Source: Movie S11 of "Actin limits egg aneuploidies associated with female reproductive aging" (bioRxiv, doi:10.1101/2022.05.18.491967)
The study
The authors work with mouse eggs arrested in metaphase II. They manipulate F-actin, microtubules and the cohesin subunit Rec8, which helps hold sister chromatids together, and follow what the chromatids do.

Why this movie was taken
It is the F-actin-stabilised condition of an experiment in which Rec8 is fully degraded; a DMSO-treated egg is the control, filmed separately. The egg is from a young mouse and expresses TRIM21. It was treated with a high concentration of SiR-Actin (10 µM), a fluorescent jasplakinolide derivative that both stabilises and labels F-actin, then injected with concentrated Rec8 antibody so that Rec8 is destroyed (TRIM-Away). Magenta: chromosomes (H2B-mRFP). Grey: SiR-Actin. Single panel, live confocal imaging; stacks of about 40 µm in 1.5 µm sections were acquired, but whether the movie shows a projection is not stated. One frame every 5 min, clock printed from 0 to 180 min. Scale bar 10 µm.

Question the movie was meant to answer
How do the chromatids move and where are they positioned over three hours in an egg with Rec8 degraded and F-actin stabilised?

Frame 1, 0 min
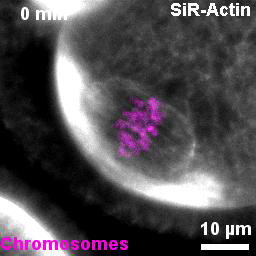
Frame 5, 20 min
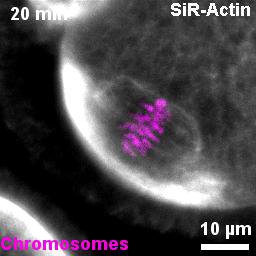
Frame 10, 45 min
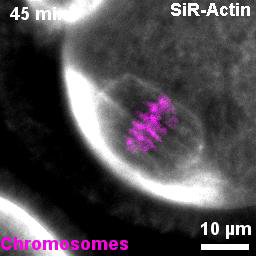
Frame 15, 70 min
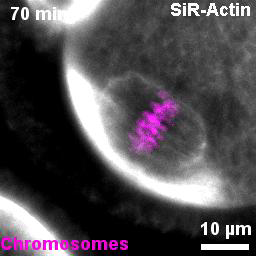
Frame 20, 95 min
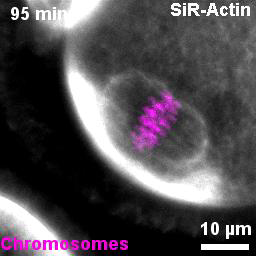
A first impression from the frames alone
The plate tightens when simple drag on freed sisters predicts slow spreading. Seen: the plate goes from loose and gappy, about 8 µm wide along the spindle axis, to about 6-6.5 µm by 65-75 min and just under 6 µm at 180 min. It shows no lasting widening. Known: after cohesin loss, kinetochore fibres should still pull sisters apart. Inference: if stabilised actin acted only as a viscous brake, freed sisters should creep outward slowly. Net narrowing instead suggests one of three things: a spring-like or crosslinked restraint, active gathering at the equator, or sister linkage that remains. The notes treat narrowing and restraint separately, but the sign of the change helps choose between mechanisms. Slight spindle roll could also narrow the outline.

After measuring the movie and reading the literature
Egg's chromosome plate tightens; cause untested
In the one filmed mouse egg treated to destroy the sister-chromatid glue and stabilise actin, the chromosome plate narrows by about a third in three hours; smaller or less steady narrowing is seen in three of five of the paper's other movies without the actin stabiliser, so the tightening alone does not tell us what actin does.

What could not be tested comes first. This is one egg, the only SiR-Actin movie, shown in two dimensions. Neither the distance between sisters nor Rec8 was measured in it. No cause of the narrowing can be shown from it.

The narrowing itself is real as an outline change. Plate width falls from about 8.3 to 5.8 µm against frame-to-frame noise of 0.26 µm, a fall of 26-34% at three thresholds, while plate length barely changes. Most of it happens by 70 minutes, with a small rebound at 20-40 minutes and a slow drift afterwards. The chromosome signal does not fade, and the same kind of measure registers the scatter of the DMSO control.

The proposed inference was that a viscous actin brake predicts slow spreading, so narrowing points to a spring, active gathering or remaining linkage. Two findings weaken it. Some narrowing occurs without SiR-Actin in three of five other movies: 12% in S13 before it widens, 14% in S16, and late, after scatter and an in-plane turn, in S5. And the paper's mean over 28 SiR-Actin eggs rises slowly to about 1.65, as a leaky brake would give.

Other results go against treating this as wholly ordinary. By 60-80 minutes this egg has narrowed 22%, more than any of those three, and it never scatters. Two of the three carry a microtubule stabiliser. The matched DMSO egg S10 does not narrow, and S17, without F-actin, stays flat. So an actin contribution to the size or persistence of the narrowing remains open.

My best reading, at about even odds, is ordinary alignment: a loose plate, disturbed by handling and injection, tidied by equator-directed forces while sisters are still linked or held near each other. The paper counts such realignment in DMSO eggs with partial Rec8 loss, and intact meiosis II eggs take about 70 minutes to congress. Spindle tilt may add to the first 20 minutes, when the image changes most; a rough simulation and the one clear pole speak against tilt alone.

The paper's text does not discuss narrowing in the passages read. Its stills show it, and several single-egg SiR-Actin traces lie below their starting value, too overlapped to count. Those traces are 3D box volumes, so they are consistent with narrowing rather than proof of it. The published version is the nearest work; what is left over is a time course in one egg. Sister distance in 3D and Rec8 in the same eggs, plus SiR-Actin without Rec8 antibody, would decide. Scale bars in movie and figure seem to differ about twofold.

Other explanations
1. Spindle tilt or focal shift as main cause (about 20%; likelier as a contributor to the first 20 min). For: biggest image change and turn are early; signal rises; open-centred frame 1. Against: in a toy simulation 20 degrees of tilt adds only 1.1 µm and untilting would lengthen the projected 24 µm spindle by about 1.4 µm; the clear pole moves 12.0 to 11.6 µm from the plate, the wrong way (the other is obscured by cortex); narrowing continues at 40-70 min. The decisive test needs z data and could not be run.
2. Elastic or crosslinked actin restraint pulling freed sisters back (about 18%). For: this egg narrows more, and more lastingly, than the 3 non-SiR-Actin eggs that narrow; actin surrounds the spindle. Against: narrowing does occur without SiR-Actin, and the mean of 28 SiR-Actin eggs rises to about 1.65.
3. Active actin gathering (about 5%). No direct evidence; inner spindle signal does not rise lastingly (57, 64, 50).
4. Display, segmentation or other (about 7%). Thresholds agree and the signal does not fall.

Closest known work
Nearest: PMC9858517 (opened by passages; figures not viewed), the published version of this study. Same experiment, brake model and realignment; narrowing not discussed in the passages read. What is left as new is only the measured course of the narrowing in one egg and its comparison with five other movies.
PMC12618256 (opened by passages): REC8 degradation scatters chromatids in metaphase II eggs, faster without F-actin; no actin-stabilised narrowing in those passages.
PMC6680117 (opened by passages): meiosis II congression takes 70 ± 20 min, then a stable plate; same alignment, but cohesion intact and no drugs.
PMC9364240 (abstract only): flux-driven centring of kinetochores in human cells, a possible inward force without actin.

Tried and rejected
- Bleaching or clipping: rejected.
- Threshold dependence: rejected for the main movie. In S16 and S17 the lowest threshold (20%) picks up background and is unusable.
- Straightening of a bent plate: rejected; local thickness also falls, 6.8 to 4.8 µm.
- Spindle shortening: no large pole change, but one pole merges with cortex.
- First S13 segmentation included label text and gave wrong lengths; replaced.
- "The same narrowing in other conditions": narrowed after a check to smaller or less steady narrowing in 3 of 5.
- Counting SiR-Actin traces below 1 in Fig. S4c: tried, lines overlap.
- Tilt simulation is a toy with assumed geometry.

